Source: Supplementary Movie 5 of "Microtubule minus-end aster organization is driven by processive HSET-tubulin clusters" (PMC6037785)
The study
The authors use purified proteins, and separately cultured cells, to ask how HSET organises microtubules into bundles or asters, and whether soluble tubulin (tubulin not in microtubules) affects the motor.

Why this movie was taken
It images motor, soluble tubulin and microtubule tracks together in a cell-free assay. Stabilised, non-growing GMPCPP microtubules (bovine brain tubulin, Alexa594-labelled) are fixed to a coverslip; full-length EGFP-HSET (10 nM) and Cy5-tubulin (40 nM) are in solution with ATP. Channels are recorded near-simultaneously by TIRF microscopy, which shows fluorescence close to the glass. Four stacked rows show the same field: row 1, microtubules; row 2, EGFP-HSET; row 3, Cy5-tubulin (rows 1-3 in greyscale); row 4, merge (microtubules red, HSET green, tubulin magenta). Microtubule plus and minus ends are not marked. The printed clock runs from 00:00 to 04:54 min:sec over 148 frames, about 2 s apart. Scale bar 10 µm.

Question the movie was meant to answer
Where are HSET and soluble tubulin relative to the microtubules and to each other, and how, if at all, do their positions change over time?

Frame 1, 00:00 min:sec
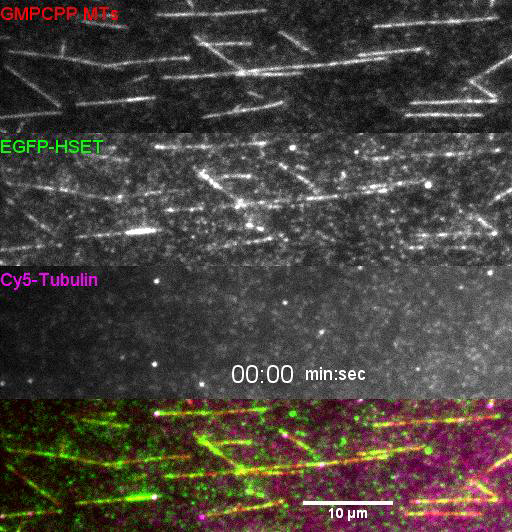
HSET is a dimeric kinesin-14 with C-terminal motor heads that step toward microtubule minus ends and an N-terminal tail with a second microtubule-binding site. This lets it crosslink and slide microtubules, and in cells it helps focus spindle poles. In other work, single kinesin-14 dimers are usually non-processive: HSET alone mostly diffuses back and forth along a microtubule, and becomes processive when several dimers are joined (PMC13265731). Here the tracks are fixed and non-growing, so the assay asks whether soluble tubulin stays in solution or associates with HSET, perhaps through the tail, and whether the two then move together.

At the start, HSET already decorates most microtubules, unevenly, with many additional puncta between them. One microtubule carries a dense HSET stretch about 3 µm long near one end; this might be an overlap where both ends of the motor can bind, since the microtubule signal also looks somewhat stronger there. Tubulin does not coat the lattice. Most of it appears as diffuse haze, plus a few bright puncta, several of them on microtubules. Some sit at microtubule ends, including the one beside the dense HSET stretch, and others lie along the lattice with HSET. These puncta probably hold multiple tubulins, but one frame cannot show whether HSET carried them there, and end polarity is unmarked.

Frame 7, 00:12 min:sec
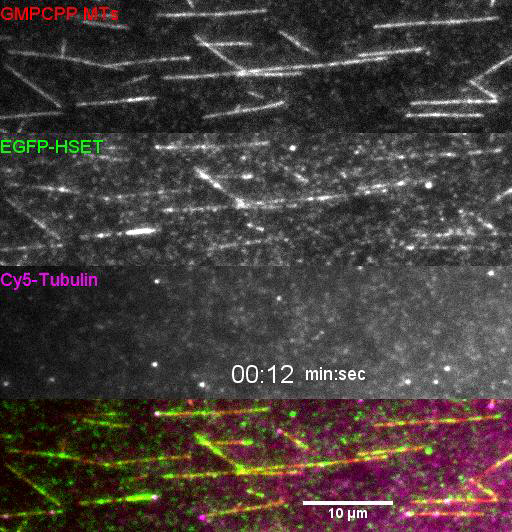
Soluble tubulin is now being transported along the fixed microtubules. On the upper of two close, parallel microtubules, a tubulin punctum advances steadily in one direction without reversing, covering about 3 µm in 12 s (roughly 0.25 µm/s). On the lowest microtubule at the far left, a second punctum covers about 2.5 µm in the same time (0.21 µm/s), while another behind it on that track creeps the same way by less than 0.5 µm. This persistence argues against diffusion and, since HSET is the only motor present, points to HSET pulling them. HSET lies along both tracks, but at this density its patchy signal makes a companion spot hard to isolate. A tubulin-bound complex containing several HSET dimers would probably stay attached longer than a single dimer; different motor numbers might also explain the different speeds.

Another tubulin punctum on a short diagonal microtubule travels about 0.8 µm within the first few seconds, then stops at the microtubule end. Several end-located puncta seen earlier also stay put, including the one beside the unmoving dense HSET stretch. Run-then-stop behaviour suggests these are minus ends. Binding is also dynamic: a new tubulin punctum appears near the end of the neighbouring parallel microtubule, where HSET is concentrated, while one on the long microtubule dims but stays in place.

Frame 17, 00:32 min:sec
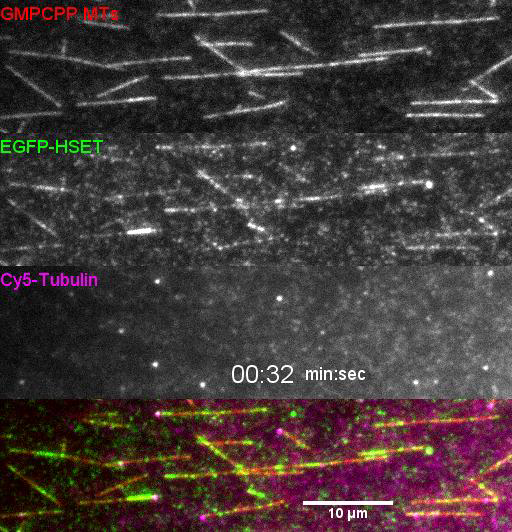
HSET-dependent transport is now delivering tubulin to microtubule ends, but not always holding it there. On the short diagonal microtubule, a second tubulin punctum appears on the lattice around 18 s, moves toward the end that already holds the earlier arrival, and joins it by about 26 s. It covers roughly 1.3 µm in 8 s, and the end punctum is brighter afterwards. Two cargoes running the same way and stopping at the same place strengthen the case that this is the minus end. On the far-left microtubule, by contrast, the faster cargo reaches its end by 18 s and is gone by 24 s.

On the upper parallel microtubule, the tubulin punctum has advanced another 4 µm or so in its original direction (about 0.2 µm/s), nearing the end. On the lower one, the punctum at the opposite end slips back about 1 µm along the lattice by 26-30 s, more than half of it within 2 s, without being lost. A complex that steps loosely and can slide would behave this way.

Motor and cargo now visibly travel together: on the far-left microtubule, an HSET spot keeps pace with the slow tubulin punctum for about 1.7 µm (0.1 µm/s). The bright HSET spot just beyond the long microtubule's end has no tubulin; it may be HSET gathered at the tip or stuck to the glass.

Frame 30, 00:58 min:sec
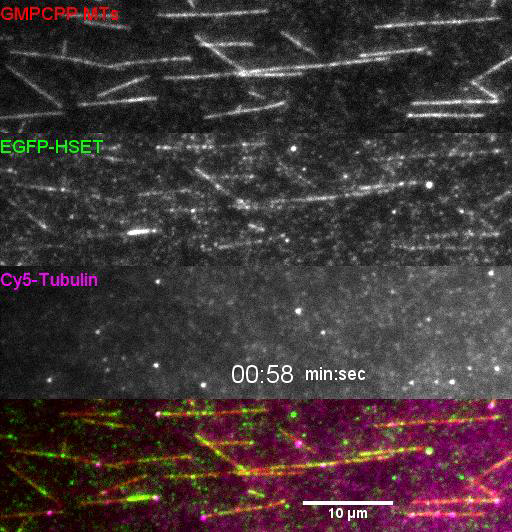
HSET's hold on tubulin at microtubule ends now looks reversible. On the lower parallel microtubule, the punctum that had slipped back returns to its end by 00:36-00:38, about 1 µm at roughly 0.2 µm/s, so a complex can loosen and be hauled back without leaving the lattice. On the short diagonal microtubule, another tubulin punctum joins the end cluster by 40 s. The bright cluster stays through 48 s, but at 50 s the end is empty and a similarly bright punctum lies about 4 µm back. It then moves toward that end, covering about 1.5 µm in 8 s (0.18 µm/s). The cluster may have slid or rebound, but bright cargoes have been landing on this microtubule about every 16 s, so a fresh landing as the old cluster detached is equally plausible. The renewed run still fits a minus end.

Elsewhere transport continues: the upper parallel microtubule's punctum reaches the end by about 40 s and stays. On the far-left microtubule the slow punctum travels another 3 µm at 0.1 µm/s. At the left-hand junction, a punctum runs along one microtubule to its end by 44 s, pauses there about 12 s, and is just setting off along the microtubule it meets. A complex with several motors could grip both tracks at once. New puncta also bind both parallel microtubules.

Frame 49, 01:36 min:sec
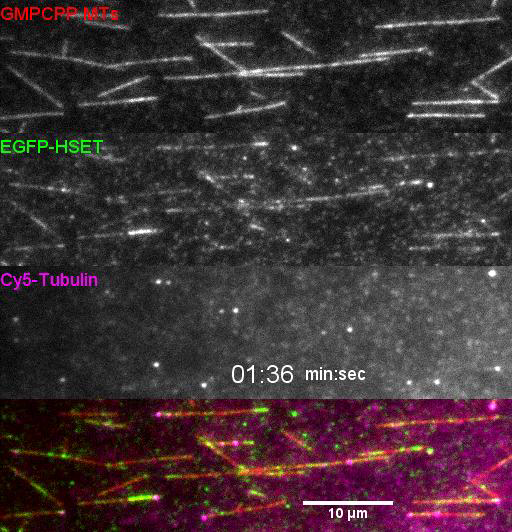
HSET-bound tubulin can change tracks and then run far. From the left-hand junction, the punctum that had paused now travels along the second microtubule for about 9 µm at 0.25 µm/s, twice its earlier average speed, passing stationary HSET spots and nearing the far end by 01:36. On the far-left microtubule, the slow cargo reaches its end at about 01:10 and stays, with HSET brightening there at arrival. Cargo also accumulates at the end of the microtubule in the upper right, where a second punctum merges with the resident one between 01:30 and 01:36, leaving it brighter.

Other attachments fail. The punctum moving on the short diagonal microtubule is gone by 01:00, showing that even a bright complex can be lost, through detachment or bleaching. On another diagonal microtubule, beside the upper parallel one, a punctum appears at 01:04 and travels about 2.7 µm in 14 s (0.2 µm/s), away from the parallel microtubule's tubulin-loaded end; it is gone by 01:24.

On the long overlapping microtubules, one punctum moves 1.5 µm in 6 s while another stays fixed throughout, so HSET on the track does not guarantee transport; the fixed complex may be stuck or tethered without productive motors. HSET also brightens at one end of the upper microtubule, opposite its tubulin-bearing end, without a detectable tubulin punctum, so HSET accumulation and tubulin retention can be separate.

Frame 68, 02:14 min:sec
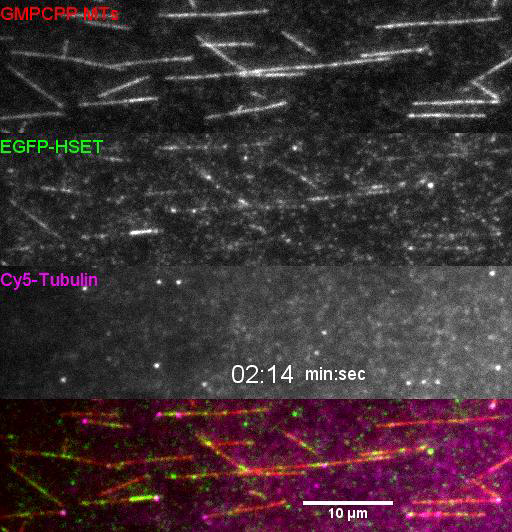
HSET is hauling tubulin in long runs that end at particular microtubule ends. On the upper microtubule, the punctum near the tubulin-loaded end joins it by 01:42. A new cargo, seen by 01:48, then heads the same way, covering about 5.7 µm in 26 s (0.22 µm/s). On the short microtubule just below, a punctum runs about 4 µm at 0.2 µm/s, then stays at the end from about 02:02. Such steady runs suggest teams of HSET dimers on multi-tubulin complexes, and shared destinations suggest minus ends.

On the overlapping microtubules, a moving punctum meets the fixed one around 01:48, then a similarly bright punctum continues about 1.6 µm beyond, leaving a dimmer one behind. The cargo probably passed, perhaps on the adjacent lattice, although exchange is possible. It is gone by 02:02.

The HSET patch opposite the upper microtubule's loaded end has faded by 02:14, while the dense stretch persists, so some HSET accumulations are far less stable than others.

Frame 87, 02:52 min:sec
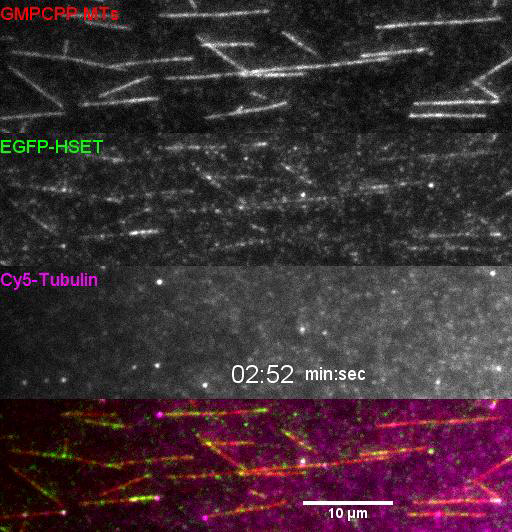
HSET and tubulin now form a clearly shared punctum: a bright HSET spot and a tubulin spot appear together by 02:26, just beside the overlapping microtubules, and stay put through 02:52. Because this complex seems to sit off the lattice, probably stuck to the glass, it suggests that HSET can hold tubulin without track attachment, although co-aggregation is possible.

Transport continues on several tracks. On the upper microtubule, the long-running cargo covers its last 2 µm or so and joins the end punctum by 02:26, at about 0.2 µm/s. On the far-left microtubule, a new cargo appears at 02:40 and moves about 2.5 µm toward the loaded end by 02:52 (0.2 µm/s), with a fainter one ahead of it. On the microtubule with the dense HSET stretch, a cargo appears by 02:46 and reaches the edge of that stretch, heading for the tubulin-loaded end. These directions match those seen before on each track or the end already loaded, as expected for minus-end transport.

Retention still varies: the punctum at the end of the short upper-left microtubule is lost by 02:18 and the one at the left end of the lower parallel microtubule by about 02:36, while the fixed one on the overlapping microtubules remains. HSET at the tubulin-free end of the upper microtubule partly recovers, so that accumulation fluctuates.

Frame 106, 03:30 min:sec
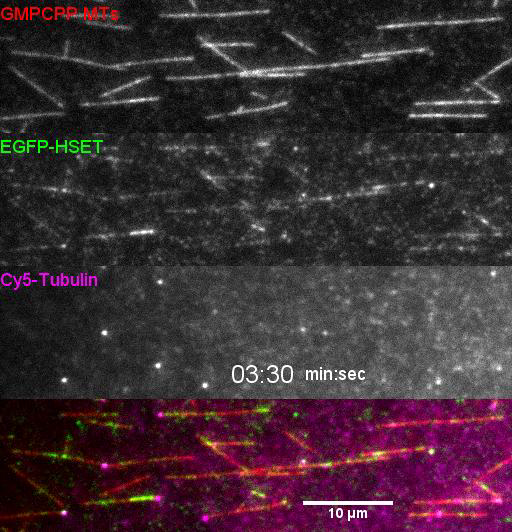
HSET-dependent transport is now concentrating tubulin at two left-hand microtubule ends. On the far-left microtubule, the cargo seen at 02:52 covers its remaining 4.5 µm or so at about 0.2 µm/s and has merged with the end punctum by about 03:18, which is brighter afterwards and still carries HSET. On the neighbouring microtubule, another cargo crosses the whole dense HSET stretch at about 0.28 µm/s and merges with the punctum beside it by 03:02. The stretch therefore neither stops nor visibly slows the complex. If it is a microtubule overlap packed with crosslinking HSET, cargo can still pass, perhaps on free protofilaments.

Arrival does not guarantee retention. On the lower of the two right-hand parallel microtubules, an unusually bright tubulin complex appears by 02:56, travels about 1.5 µm to the end in 8 s, and is gone by 03:06. Such abrupt loss of a large complex suggests detachment more than gradual bleaching. The punctum behind it stays fixed.

At the left-hand junction, a faint cargo has sat at a microtubule end since its arrival, and at 03:30 a much brighter tubulin complex appears there, probably binding directly from solution. In the off-lattice shared punctum, HSET fades more than tubulin, through unbinding or bleaching.

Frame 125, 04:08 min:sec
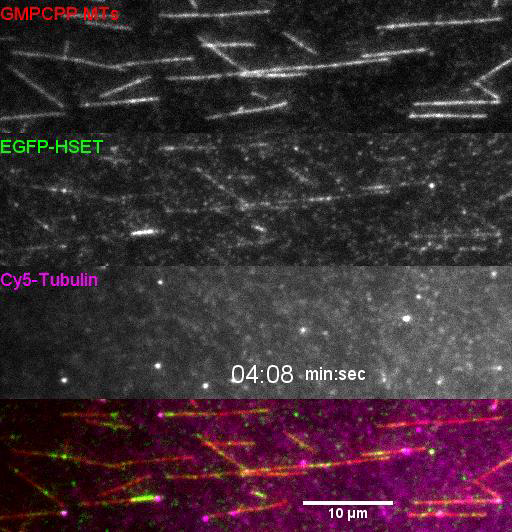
HSET carries tubulin away from the left-hand junction again. The bright complex that landed there moves about 1.2 µm along the left-hand microtubule by 03:36, accompanied by a distinct HSET spot at 03:34-03:36, and is gone by 03:38. The fainter cargo stays behind at the junction. Then, from about 03:54, this second cargo leaves too, after a pause of well over a minute, and moves in the same direction at about 0.15 µm/s. It repeats the earlier pause and change of track, so the junction acts as a transfer point, probably because motors on one complex can bind either lattice.

At 04:04 an exceptionally bright tubulin complex appears on the microtubule continuing from the overlapping pair, and by 04:08 it has moved about 0.8 µm. With no approach visible, it probably landed as a preformed cluster. HSET shows no matching bright spot, so a few motors may pull many tubulins. It moves away from the nearby tip that has the bright HSET spot beyond it, so that spot does not mark the destination of transport.

On the lower central microtubule, another punctum moves about 1.7 µm toward the tubulin-loaded end from 03:58 to 04:08. Most end-bound tubulin stays put, yet HSET weakens at the far-left loaded end and in the off-lattice punctum, so visible HSET and tubulin need not persist together.

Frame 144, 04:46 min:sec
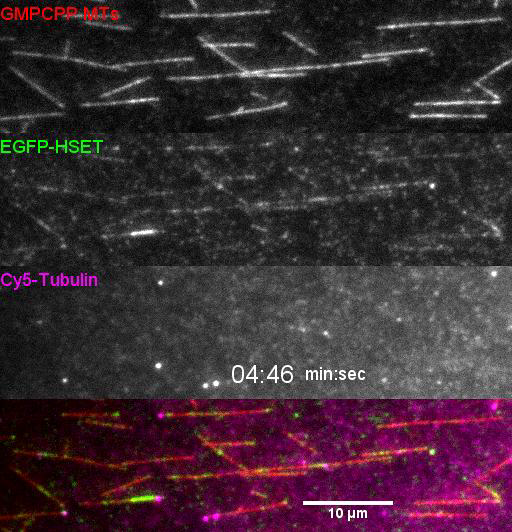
HSET-driven delivery is frequent, but the grip on tubulin at ends is often brief. On the lower central microtubule, the earlier cargo is lost by 04:10. Another, visible from about 04:22, covers 2.5 µm at 0.2 µm/s and merges with the end punctum at 04:36. That punctum brightens for about 4 s and is back to its former level by 04:40, so the delivered tubulin was not kept. A third cargo appears at 04:42 and heads the same way.

The lower right-hand parallel microtubule repeats its earlier sequence: a bright complex appears at 04:22, covers about 2.4 µm to the same end in some 14 s (0.17 µm/s), is held there through 04:44 and is gone by 04:46. The punctum behind it again stays fixed. On the upper parallel microtubule, the end punctum delivered early in the movie finally disappears between about 04:24 and 04:30, while HSET remains there.

The exceptionally bright complex on the microtubule continuing from the overlapping pair moves about 1.4 µm in all (0.22 µm/s) and vanishes by 04:12, so it was engaged by motors before it was lost. On the right-hand microtubule rising from the junction, at least three cargoes move in single file away from the junction. The cargo released from the left-hand junction continues about 5 µm more, hesitating near a crossing microtubule.

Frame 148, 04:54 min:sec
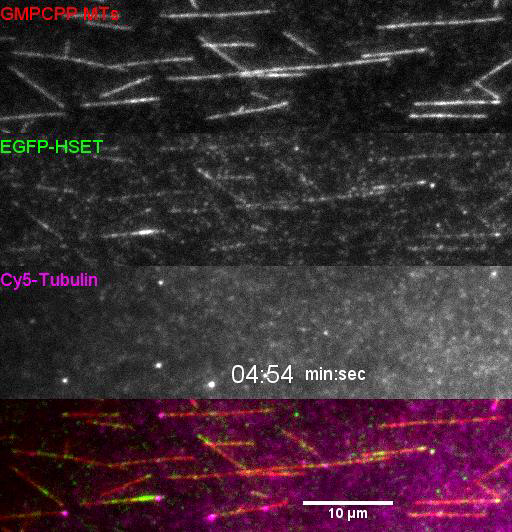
Even a long-lived tubulin complex can be lost from an end while HSET brings in another. On the lower central microtubule, the end punctum that had been there since the start is no longer separate at 04:48. The incoming cargo continues smoothly past that moment, covering another 0.5 µm or so toward the end by 04:54 at a falling speed. Its unbroken path suggests that the resident detached within 2 s; the cargo looks slightly larger afterwards, so partial joining is also possible. By 04:52 another tubulin punctum lies about 6 µm behind it on the same track, too late to judge its direction with confidence. The cargo released from the left-hand junction is still advancing in its original direction.

Brief contacts continue: tubulin in the off-lattice shared punctum brightens around 04:50, and another spot appears at a nearby microtubule end at 04:52 and is gone two seconds later. The fixed punctum and several end-held puncta remain.

The dense HSET stretch persists. One part of it is dimmer at 04:54, but similar single-frame dips have come and gone earlier, so this more likely reflects HSET exchange or fluctuation than the start of its release.

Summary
HSET works as a microtubule motor that also binds soluble tubulin, probably through its tail while its heads step along the fixed tracks. From 00:00, HSET decorated most microtubules unevenly, while tubulin was mostly diffuse, with a few bright puncta on lattices and at ends. Tubulin puncta landed on HSET-decorated tracks and moved steadily for up to 9-10 µm, usually at about 0.1-0.3 µm/s; on each microtubule, all clear runs went the same way. Arrivals joined end clusters at about 00:26, 02:26, 03:02, 03:18 and 04:36. Several end clusters lasted throughout, probably because several motors shared a multi-tubulin complex. Retention was conditional: one end punctum slipped back about 1 µm and returned (00:16-00:38), delivered tubulin was lost within seconds at 00:24, 03:06 and 04:40, and long-held puncta disappeared at 04:30 and 04:48. At a left-hand junction, two cargoes paused at one microtubule's end, then ran on along the other. A few puncta stayed fixed. HSET's lattice signal weakened overall, through bleaching or unbinding.

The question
Largely answered. Soluble tubulin does not simply stay in solution: some forms puncta on HSET-decorated microtubules, moves in one direction and collects at particular ends. The clearest evidence is at 00:00-00:40 (runs and delivery), 00:58-01:36 (a 9 µm run), 01:48-02:26 (a long run and merging) and 02:46-03:18 (accumulation). Motor and cargo do travel together: a distinct HSET spot follows the cargo in a few runs (00:12-00:30 at far left, 03:34-03:36 at the junction), and averaged over all runs HSET is brighter at the moving tubulin than beside it, or than at the same place at other times. Elsewhere HSET on the lattice hides the few motors involved, and HSET also gathers without visible tubulin. This movie has no HSET-free, tubulin-free or ATP-free comparison. In the study's companion movie, EGFP-HSET at 10-20 nM shows directional tracks with 2 µM tubulin and none clearly without it, which supports tubulin making HSET processive, perhaps by joining dimers. Minus-end direction is inferred, because ends are unmarked.

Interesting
First, cargo changes track. At the left-hand junction one punctum paused about 12 s (00:44-00:56) and another well over a minute (02:12-03:54) before running along the second microtubule. A complex with several HSET dimers could hold both lattices, the same geometry needed to pull microtubule ends together. The change of path is clear; the number of motors is a guess. Counting bleaching steps of HSET at junctions would test it.

Second, end-held tubulin can slip or be lost abruptly. The slip at 00:16-00:38 is clear; the apparent 4 µm jump on the short diagonal microtubule (00:48-00:50) may instead be a new landing. Retention may depend on how many motors are engaged. Faster imaging, optical trapping and varied HSET concentration would test this.

Third, a dense, 3 µm HSET stretch persists throughout beside a tubulin-loaded end, yet a cargo crosses it at about 0.28 µm/s (02:52-03:02). It may be a crosslinked microtubule overlap that leaves free lattice for transport. The crossing is clear; the overlap is tentative. Polarity-marked microtubules and photobleaching recovery would test it.

